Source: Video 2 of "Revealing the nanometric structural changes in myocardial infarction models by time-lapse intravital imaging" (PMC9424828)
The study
The authors develop two-photon imaging of the contracting heart in living mice, without cardiac pacing, to look at cardiomyocytes at subcellular resolution in healthy animals and in a myocardial infarction model.

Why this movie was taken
It belongs to the step-by-step tests of the imaging method. The left ventricle is exposed through the chest wall, and a ring with a glass coverslip, held by a micromanipulator, rests on the heart as a tissue stabilizer. Acquisition is not synchronized with the ECG. The dye di-2-anepeq (red), injected into the tail vein, stains membranes: the outer membranes of cardiomyocytes and the transverse tubules, whose spacing the authors use as sarcomere length. Single panel; resonance scanning, stated as 30 Hz (512 × 512 pixels) for S2a. A mouse heart typically beats at 6–8 Hz. No clock is printed, and playback speed is unknown. Scale bar 10 µm.

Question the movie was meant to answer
With the stabilizer alone, how do the position and sharpness of the cardiomyocytes behave from frame to frame?

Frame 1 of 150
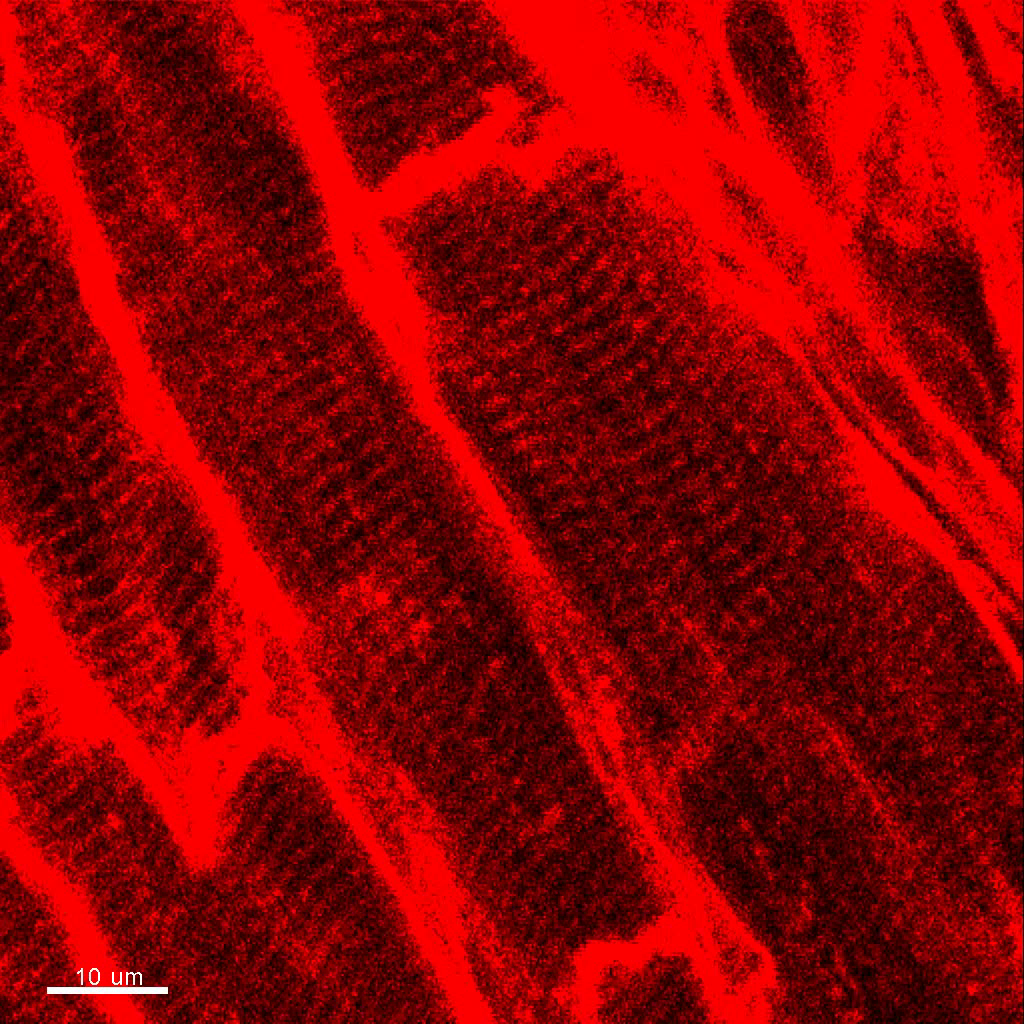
The system is the working wall of a living mouse's left ventricle, where cardiomyocytes lie side by side and pull along a shared axis. Di-2-anepeq reveals their outer membranes as broad, saturated borders, which probably also include capillary and interstitial membranes too close to separate. Inside the cells, fine cross-stripes mark the transverse tubules, which carry each action potential inward to trigger calcium release near the Z-lines. Because they repeat once per sarcomere, their spacing, roughly 2 µm here by eye, reports sarcomere length. Stepped membrane bands crossing the fibre axis are probably intercalated discs, where cells join end to end. The slender profiles beside the muscle cells are probably capillaries or connective tissue.

At 6–8 beats per second and 30 frames per second, each beat spans only four or five frames. The test is whether the stabilizer alone holds these cells in place and in focus while the heart contracts and the chest breathes.

The muscle is nearly still during this scan: borders run smoothly without shear, and tubules resolve in several neighbouring cells. That fits the quiet, filling part of the beat, although one unsynchronized frame cannot establish the phase. Stripes fade in places, perhaps where cells tilt out of the optical plane.

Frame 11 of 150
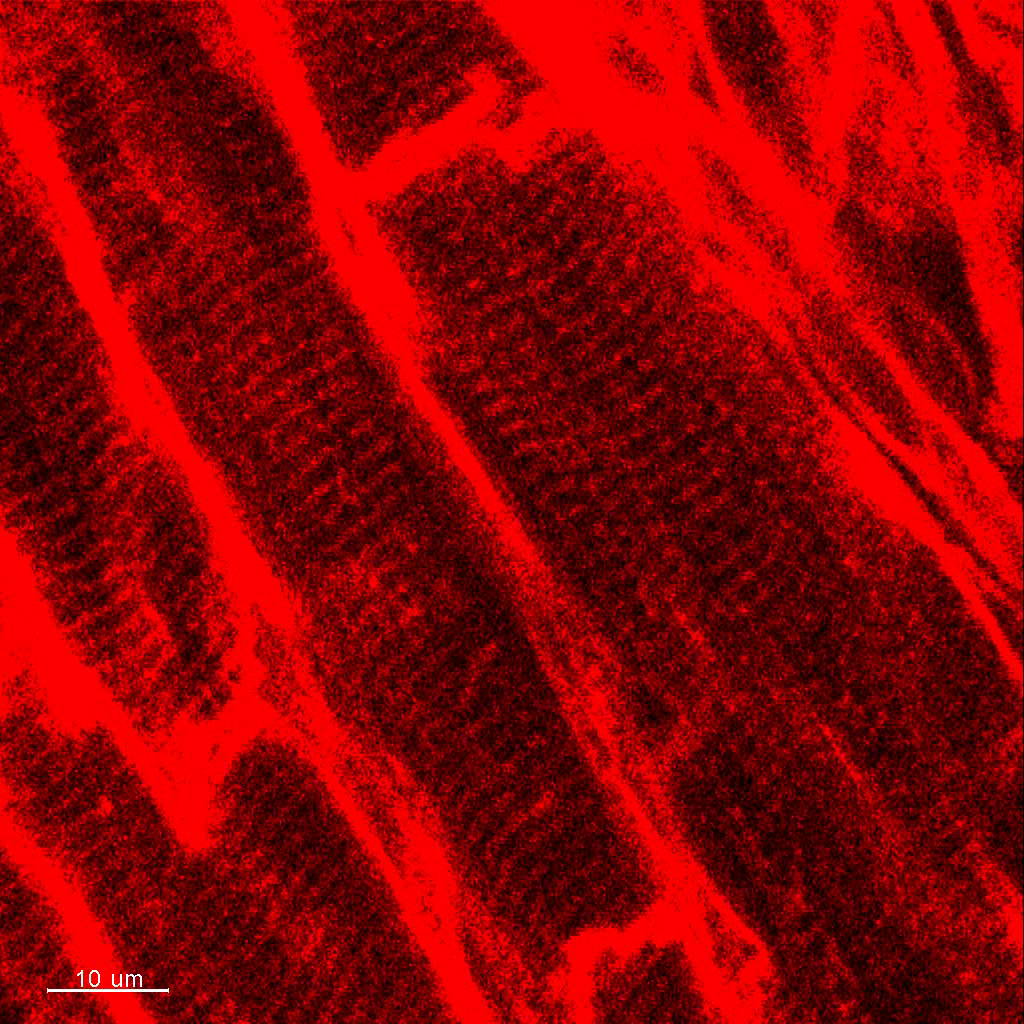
The cardiomyocytes keep their length and their neighbours here, and the tissue moves almost as one sheet. Up to about frame 9 the cells shift only slightly. By frame 11 the stepped band across the central fibre, probably an intercalated disc, sits about 2 µm further up the fibre axis, while the band closing the neighbouring cell's far end has moved only about 0.6 µm and landmarks between them an intermediate amount. The two bands, roughly 65 µm apart, have not converged, and tubule spacing stays near 2.1 µm. Sarcomere shortening of even 10% would have pulled them several micrometres closer. This suggests passive displacement, perhaps from breathing or incomplete recoil beneath the coverslip. The graded difference could be slight stretch, or one quick slide recorded line by line while still in progress.

T-tubules now resolve more clearly in the cell beside the central fibre, probably after a small change in depth. At 30 Hz two beats should have passed, yet no contraction shows. The stabilizer may suppress it, or movie frames may not correspond one-to-one with scans, making my earlier four-to-five-frames-per-beat count uncertain.

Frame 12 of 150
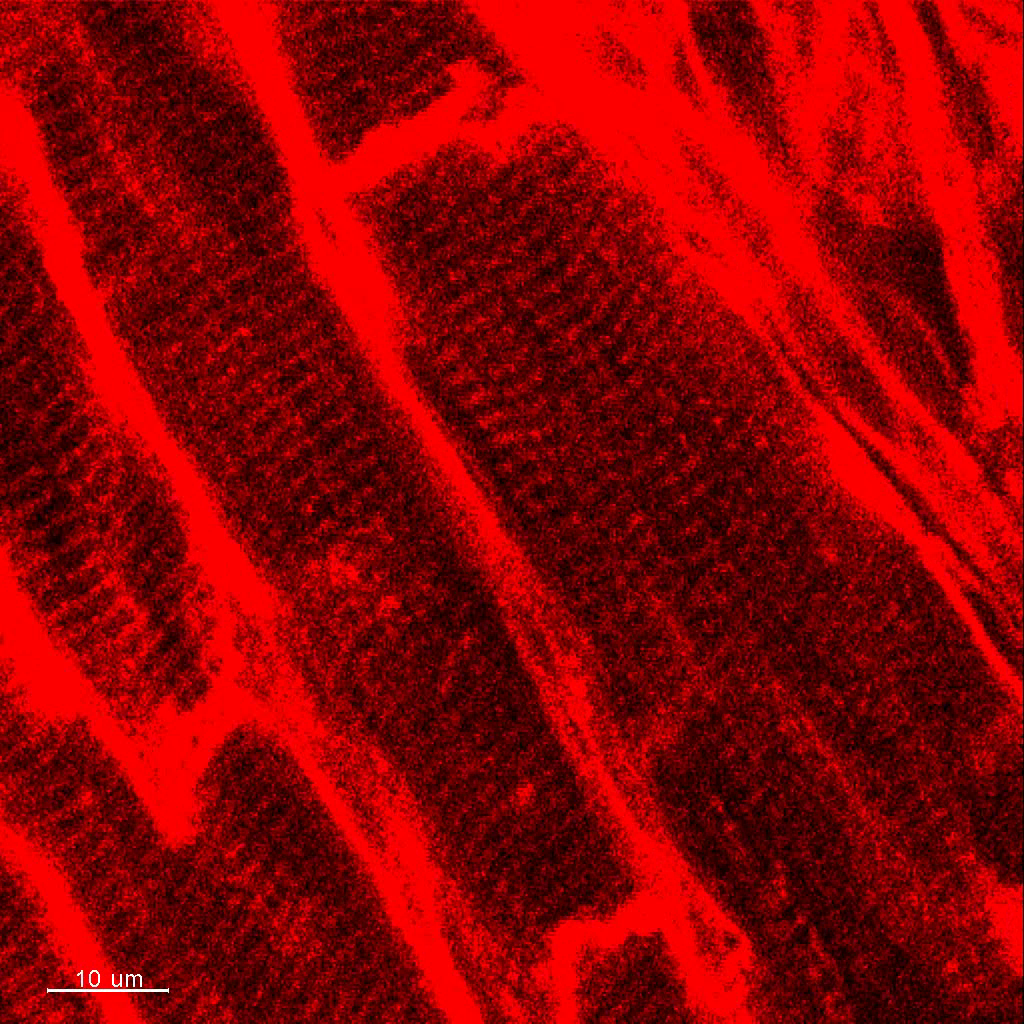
The cardiomyocytes are being carried along without visibly shortening. Between these consecutive frames the discs at both ends of the central region and the tapered membrane junction of the cells alongside all move about 2 µm the same way, partly up the fibre axis as before and now also across it. Their separations hold to within roughly 1 µm, and tubule spacing looks unchanged by eye, so this is mostly shared translation.

The likely pull comes from outside these cells: breathing, or contraction elsewhere in the wall dragging them under the coverslip. Very early local contraction, too small to measure here, remains possible.

T-tubules sharpen near the central fibre's upper disc but fade toward its middle and in the far end of the neighbouring cell. The tissue has probably tilted or changed depth slightly; tubules are unlikely to rearrange between two scans. The stabilizer therefore preserves cell outlines while still letting the muscle slide by about a sarcomere length.

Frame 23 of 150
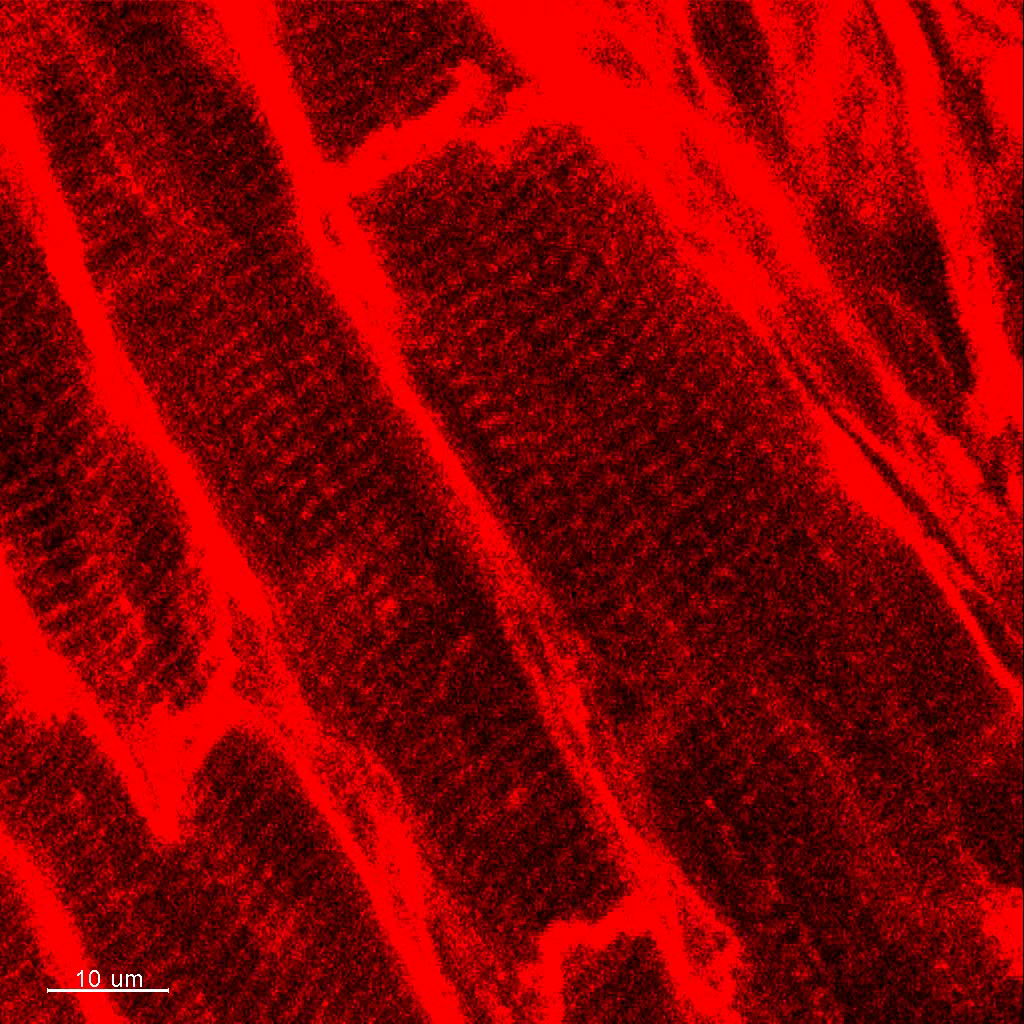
The cardiomyocytes finish the slide of frame 12, creep part of the way back, and stay close to resting length. The far disc and tapered junction complete their travel at frame 13, when the upper disc has already stopped. The lag grows steadily with distance from the upper disc, as one sheet-like slide would if each scan ran from the far disc toward the upper one and filled nearly the whole frame interval. The frames are therefore probably continuous scans. The wall then creeps about 0.5 µm back toward the far-disc end by frame 22, probably as it settles elastically. At frame 23 the upper disc alone has begun to move up the fibre axis again, by about 0.5 µm. Tubule spacing holds near 2.1 µm, so none of this looks like local contraction.

T-tubules now resolve farther along the central fibre and in the far part of its neighbour, and the border between them shows darker gaps, perhaps interstitial space. A small depth change probably brings these membranes into focus.

At true 30 Hz, frames 1–23 should span four to six beats, yet tubule spacing does not oscillate. Either shortening is strongly restrained here or these cells are not being activated with each beat; these images cannot tell which.

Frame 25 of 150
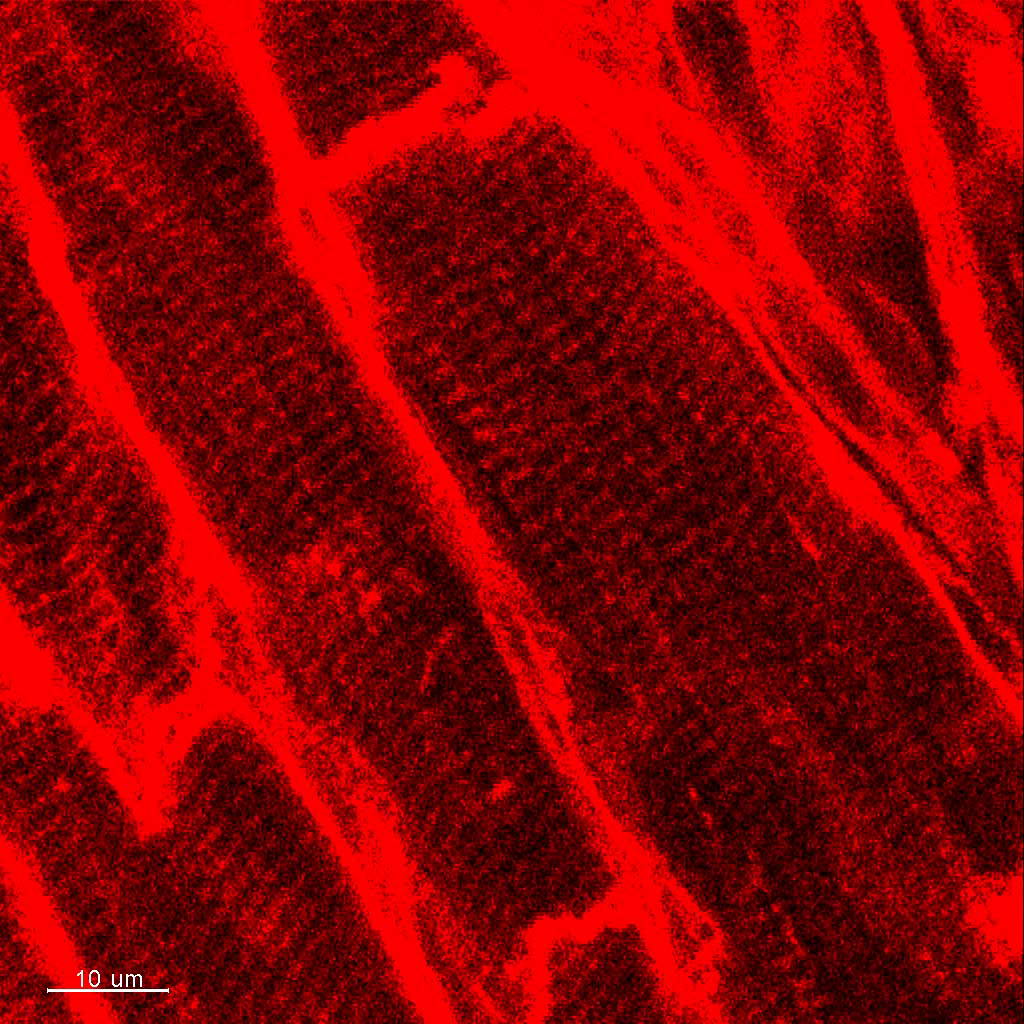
The cardiomyocytes slide again without visible shortening, completing the movement the upper disc began at frame 23. Over these two steps the central fibre's upper disc, the neighbour's far disc and the tapered junction each move about 1.3–1.6 µm in the direction of the frame 12 slide, up the fibre axis and across it. The two discs have not converged, and tubule spacing stays near 2.1 µm. Active shortening would draw them together, so the relaxed wall is probably being dragged by breathing or by muscle elsewhere. This slide comes about 13 frames after the last, nominally 0.43 s, too slow for single beats at 6–8 Hz but possible for ventilation; two events do not make a rhythm.

The plane within the cells has probably shifted too. T-tubules in the neighbouring cell are still distinct at frame 24 but blur by frame 25, while the gap in its border with the central fibre sharpens. A short membrane thread appears near the central fibre's far flank, perhaps a lengthwise tubule newly in focus. The stabilizer still holds cell outlines better than tubule detail.

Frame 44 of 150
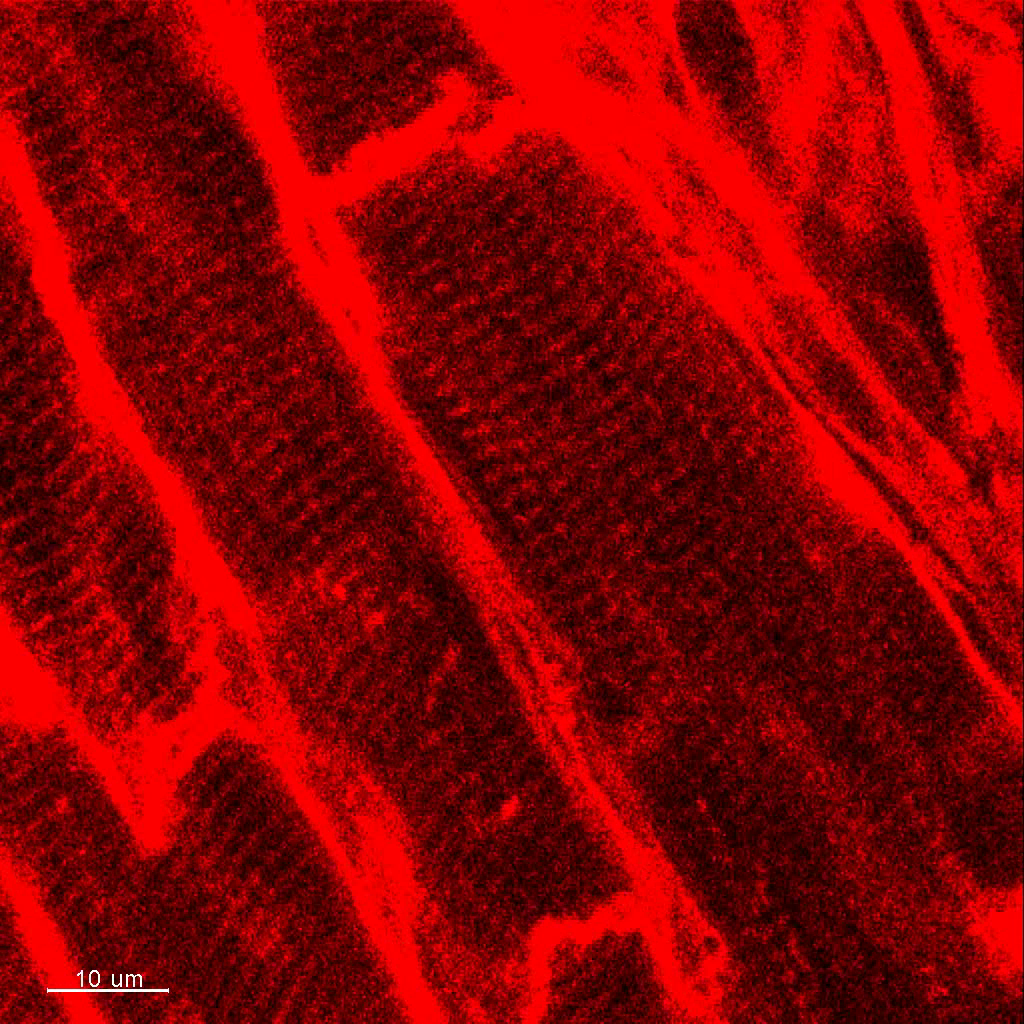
The far end of the neighbouring cardiomyocyte is pulled lengthwise, stretched, and let go, most plausibly by a contraction just beyond the imaged field. From about frame 26 to 32 its far disc and the tissue beside it move about 4 µm away from the upper disc, mid-cell membranes about 2 µm, its upper part about 1–1.5 µm, and most of the central fibre less than 1 µm. Sarcomeres near the pulled end lengthen by roughly 8–10%, tubule spacing reaching 2.2–2.4 µm, then return to about 2.1 µm. By frame 37 most of the displacement has recovered. Breathing or a slide of the whole wall should not fade across a few fibre widths like this, so local muscle beyond the far disc probably shortened, although it lies outside the view.

The central fibre's tubule spacing does not change, so this was not a beat shared by the sheet. No slide of the whole wall appears near frame 38, where a 13-frame repeat would have fallen.

From frame 42 the mid-cell spot starts toward the far disc again, but now the disc begins moving back to meet it: by frame 44 they are about 1 µm closer, so the neighbour's own far end may be starting to shorten.

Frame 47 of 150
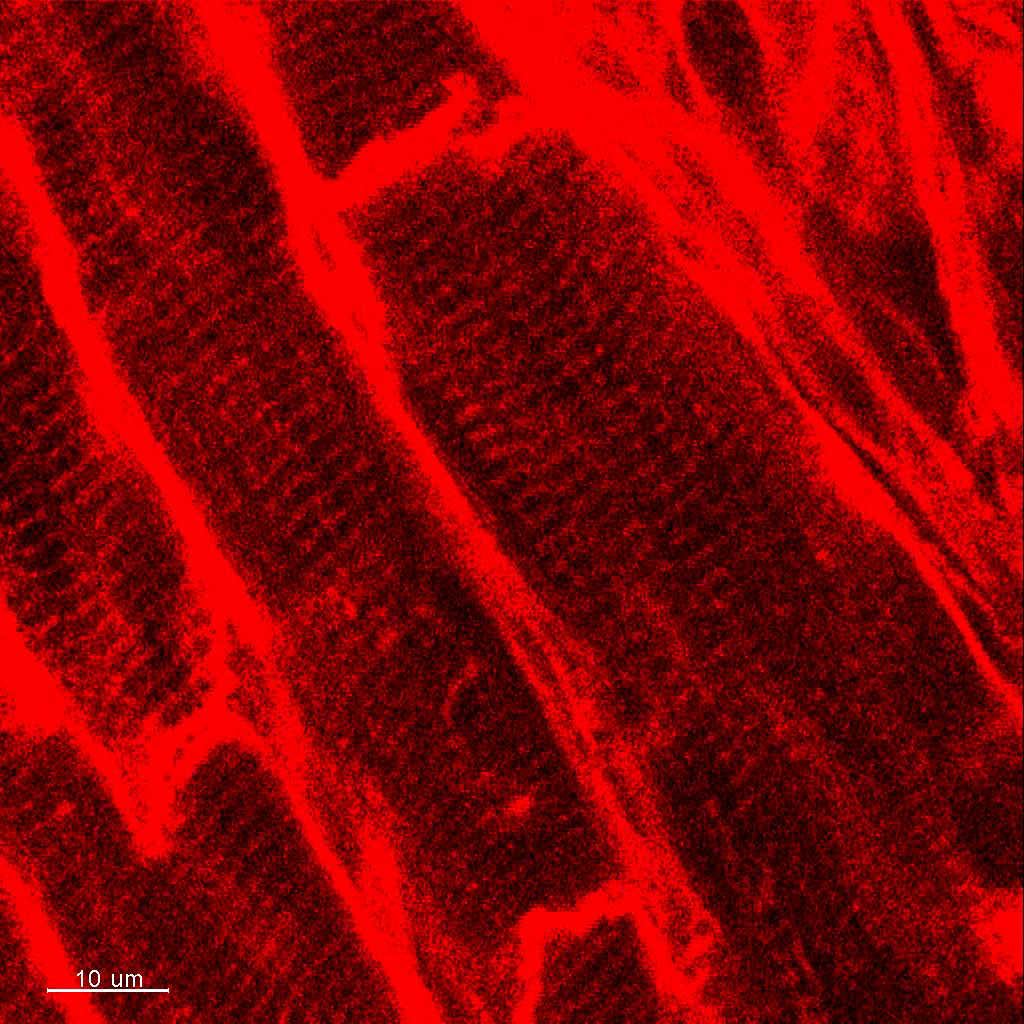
The neighbouring cardiomyocyte contracts locally, starting at its far end. Sarcomeres next to the far disc shorten from about 2.1 to 1.6 µm by frames 45–46, and by frame 47 the shortest sarcomeres lie about 10 µm farther up the cell. The bright spot and far disc draw together, from about 14 µm apart before the contraction to just under 12 µm. The part of the cell ahead of the shortened zone is still at resting length and is being pulled toward it.

The central fibre keeps its tubule spacing near 2.05 µm, so this is not a heartbeat. An action potential would activate a whole cell, and its coupled neighbours, within milliseconds. A contraction that starts at one end and advances about 5 µm per frame fits a calcium wave better, in which release at one row of junctions triggers the next by diffusion. No calcium signal is recorded, so the wave is inferred from the shortening alone. In injured, calcium-overloaded perfused rat hearts, calcium waves travel within single myocytes at about 118 µm/s (PMC9842683).

The neighbour's border thins, its thread curves and the gap beside the central fibre lengthens, probably as the shortening cell shifts and thickens.

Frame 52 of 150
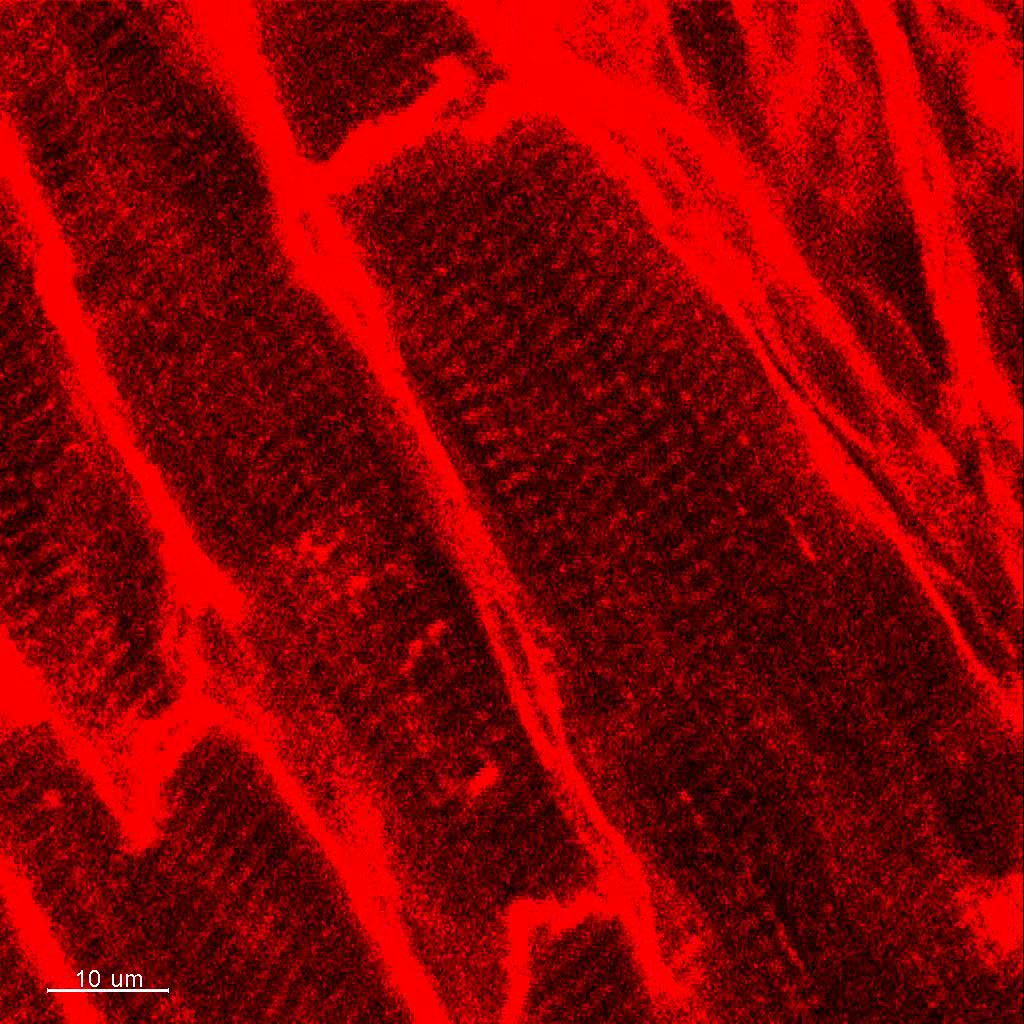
The contraction travels up the neighbouring cardiomyocyte as a wave, while the whole wall also makes a quick sideways swing. The shortest sarcomeres, about 1.7 µm, lie roughly 50 µm along the cell at frame 47 and have advanced some 25–30 µm toward its upper end by frame 52, about 5–6 µm per frame. Behind them the cell relengthens: within two or three frames tubule spacing nears 2.1 µm again, and the bright spot and far disc part from just under 12 to about 14 µm. T-tubules blur where the cell is shortening. The central fibre's spacing does not change, so activity stays local. A self-propagating calcium wave remains the best explanation.

The swing is separate. At frames 48–49 the upper disc, then the far disc and tapered junction, move about 4 µm across the fibres toward the central fibre's side. By frames 51–52 they have returned, ending 1–1.5 µm farther up the fibre axis. Relaxed and contracting cells move together, so this is an outside push. The lag again matches scan timing. It peaks about 26 frames after the slide near frame 24, which keeps a 13- or 26-frame driver such as ventilation possible.

The flank thread and border gap seen at frame 25 return, so the wall probably settles at a similar depth.

